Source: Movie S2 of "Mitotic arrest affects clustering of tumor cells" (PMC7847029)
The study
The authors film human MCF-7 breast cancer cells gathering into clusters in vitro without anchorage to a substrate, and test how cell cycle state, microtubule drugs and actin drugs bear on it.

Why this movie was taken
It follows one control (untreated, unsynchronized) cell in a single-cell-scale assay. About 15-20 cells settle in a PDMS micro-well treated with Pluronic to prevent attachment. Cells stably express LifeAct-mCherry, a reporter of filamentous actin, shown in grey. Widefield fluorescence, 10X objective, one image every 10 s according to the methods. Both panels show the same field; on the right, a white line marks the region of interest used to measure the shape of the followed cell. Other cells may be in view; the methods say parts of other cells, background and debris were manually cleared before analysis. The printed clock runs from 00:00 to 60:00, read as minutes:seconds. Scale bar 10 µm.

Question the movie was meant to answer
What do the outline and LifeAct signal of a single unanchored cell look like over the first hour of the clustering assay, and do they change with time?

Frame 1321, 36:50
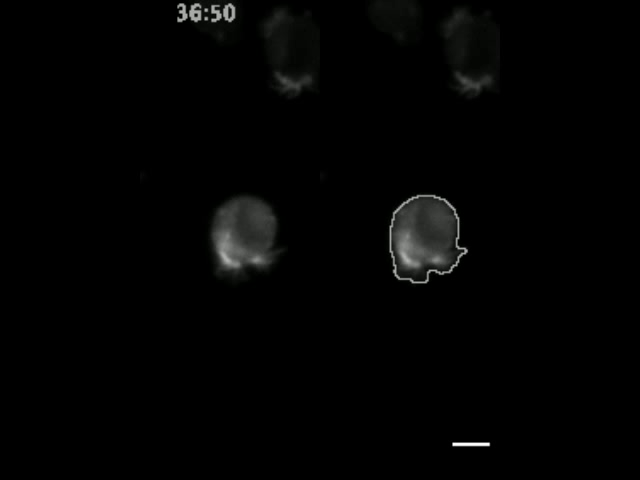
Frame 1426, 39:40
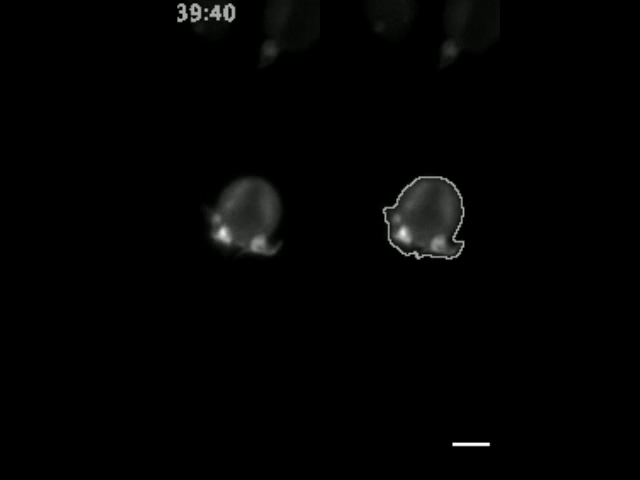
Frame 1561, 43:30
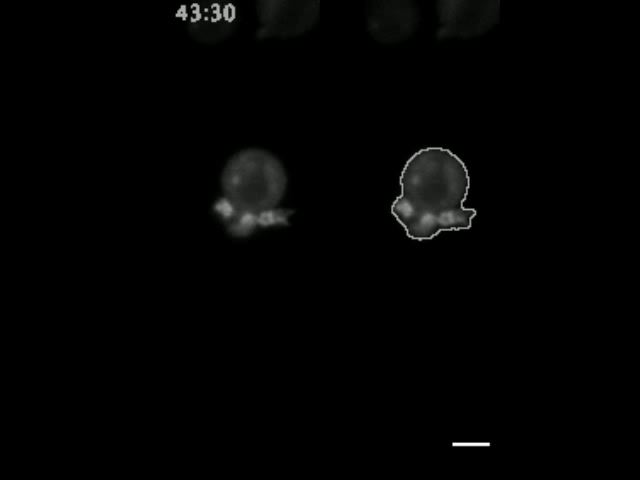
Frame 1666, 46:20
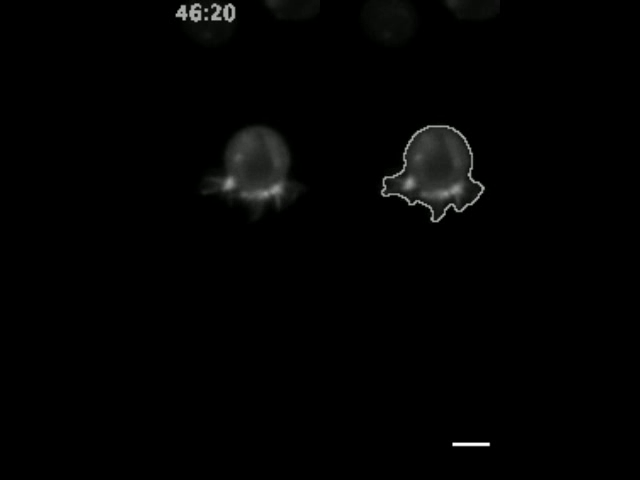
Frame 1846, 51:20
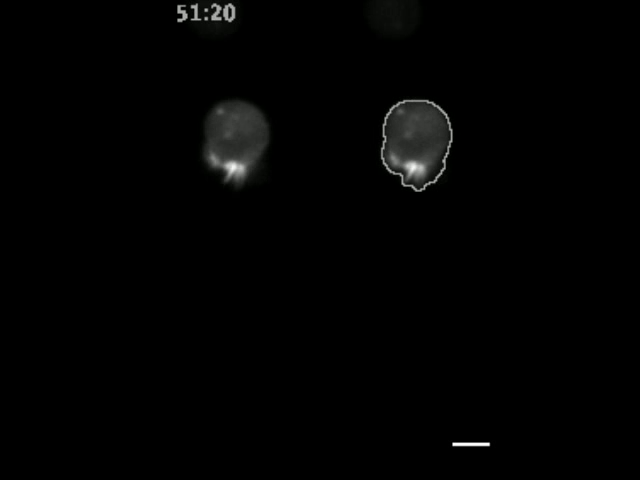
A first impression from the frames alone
The paired foci and legs may be the two edges of one annular F-actin collar seen side-on. Frames: from about 36:50 the pole often shows two LifeAct foci at opposite corners. A bar joins them at 37:40 and a curved band at 44:30, with a faint skirt between the wings at 44:30. They open as two near-parallel legs at 42:50 and end near one dominant focus at 51:20-51:30. Inference: a ring or skirt around the pole's base would give two bright edges in a widefield side view, a bar when seen edge-on, and a single focus when it constricts. That would explain several states that the notes treat as separate sites. Established knowledge: actomyosin rings can constrict necks between a cell body and a protrusion. Nothing in the background predicts a ring here.

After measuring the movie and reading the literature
Paired bright spots look like separate actin ruffles
In one filmed floating breast cancer cell, two bright actin spots that suggested a single ring seen from the side had, for about two minutes, a gap between them that an even ring could not leave, so they are more likely separate folding sheets, although no 3D images exist to prove it.

Limits first: this is one cell in one widefield movie, without z-stack, membrane dye or myosin marker. Neither a ring nor sheets can be shown directly.

The first reader saw that the active pole of a floating MCF-7 cell often carries two bright LifeAct foci, sometimes joined by a bar, sometimes drawn out as two legs, later replaced by one focus. It proposed one actin collar seen from the side that constricts. The sequence is real: between 36:00 and 52:00, 85 of 97 time points have two or more foci, and 71 have outer foci at least 45° apart (images).

A ring seen edge-on should leave light between its edges, because a 0.3 NA objective collects front and back arcs. Uniform rings added by computer gave a bridge of 27-58% of edge brightness (medians); strongly uneven ones 34-50%, with a lower tail of 7-17%. From 41:20 to 43:00 the bridge was 2-10% in 10 of 10 measured points (an eleventh was filtered out), within the range of bare cortex. The structure is open then, so one continuous, roughly even collar cannot explain the legs.

Other evidence is weaker. Foci brighten independently (rho about 0, n = 71), and 26 of 97 points have three or four foci. Positions tend to shift the same way, though shared rotation would do this too. In the one approach to a single focus, the right one fades near +18 to +27° while the left persists.

Some measurements go the other way. Over all 71 points the bridge has a median of 23%, and about 30% of points reach 35% or more; from 48:10 to 49:40 the five printed points are 35-51%. In that period outer separation falls from 66° to 33°, and the neck is about 46 of 64 pixels. Loops appear at 48:00-49:20, so a brief cup or partial ring is not excluded. Another control cell has a band across its neck in Fig. 4b.

The likeliest reading is several thin sheets on one cap, with foci where they fold or meet the body; each leg looks like a fan with its own edges. The CK666 movie has 0 of 77 frames with two foci; the dim latrunculin A movie still has 8 of 87. Sheets that combine into rosettes are known from neutrophil-like cells, and one actin-rich pole from suspended tumour cells.

The paper pictures the two-legged state in Fig. 5a but measures only aspect ratio. The persistent collar is not supported; cause and mechanism are untested.

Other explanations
1. One persistent, roughly even annular collar throughout: about 3%. For: pairs in 85 of 97 points, occasional bars. Against: no bridge in 10 of 10 measured points from 41:20 to 43:00; independent brightness. A very uneven ring can fall to 7-17% in its lowest 5% of cases; chance over successive frames was not simulated.

2. Transient cup, circular ruffle or partial ring at some times (44:10-44:40, 48:00-49:20): about 15%. For: loops, bridge 35-51% in five printed points from 48:10 to 49:40. Against: two crossing sheet edges make the same loop.

3. Constriction of such a structure into the single focus: about 4%, as part of rival 2. For: separation 66° to 33°, neck about 46 of 64 px near 49:00. Against: the right focus fades at +18 to +27° instead of meeting the left. One event only; no myosin marker, so untested.

4. Optical or editing artefact: about 2%. No saturation in sampled frames; foci persist over many time points. Exact effects of manual clearing near the cell cannot be checked.

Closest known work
Nearest, PMC5614560 (opened): HL-60 pseudopods are free-standing lamellae that combine into rosettes and are not easily identified in 2D projections. Same: several sheets at one pole without a surface template. Differs: crawling neutrophil-like cells, in 3D. Left as new: only that one suspended MCF-7 cell probably does the same, already pictured in the source paper.

PMC8042924 (opened): Rac1-driven ruffles in adherent RPE1 cells that buckle, split and fold into cups.

PMC5830403 (opened): suspended tumour cells, including breast, hold one ezrin- and actin-rich pole, with fibrillar structures at its neck in EM.

PMC7616836 (opened): actin rings round macropinocytic cups; membrane flaps in mammalian cells.

PMC5828067 (abstract only): clustering of MCF-7 cells and gap junctions.

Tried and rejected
Gap between 0.8 and 1.45 R only: misses arcs over the body, so repeated from 0.3 R with a null and injected rings. Neck width from a fixed threshold: wings widen the mask. Angle steps: confounded by shared rotation. Latrunculin A foci: noisy after body normalisation. The bridge test does not reject a ring over the full window, only at 41:20-43:00. Not run: the chance of ten successive low bridges from an uneven ring, and the bridge at f1541. Searches for a neck ring in non-adherent cells returned mainly division, epithelial and synthetic rings.

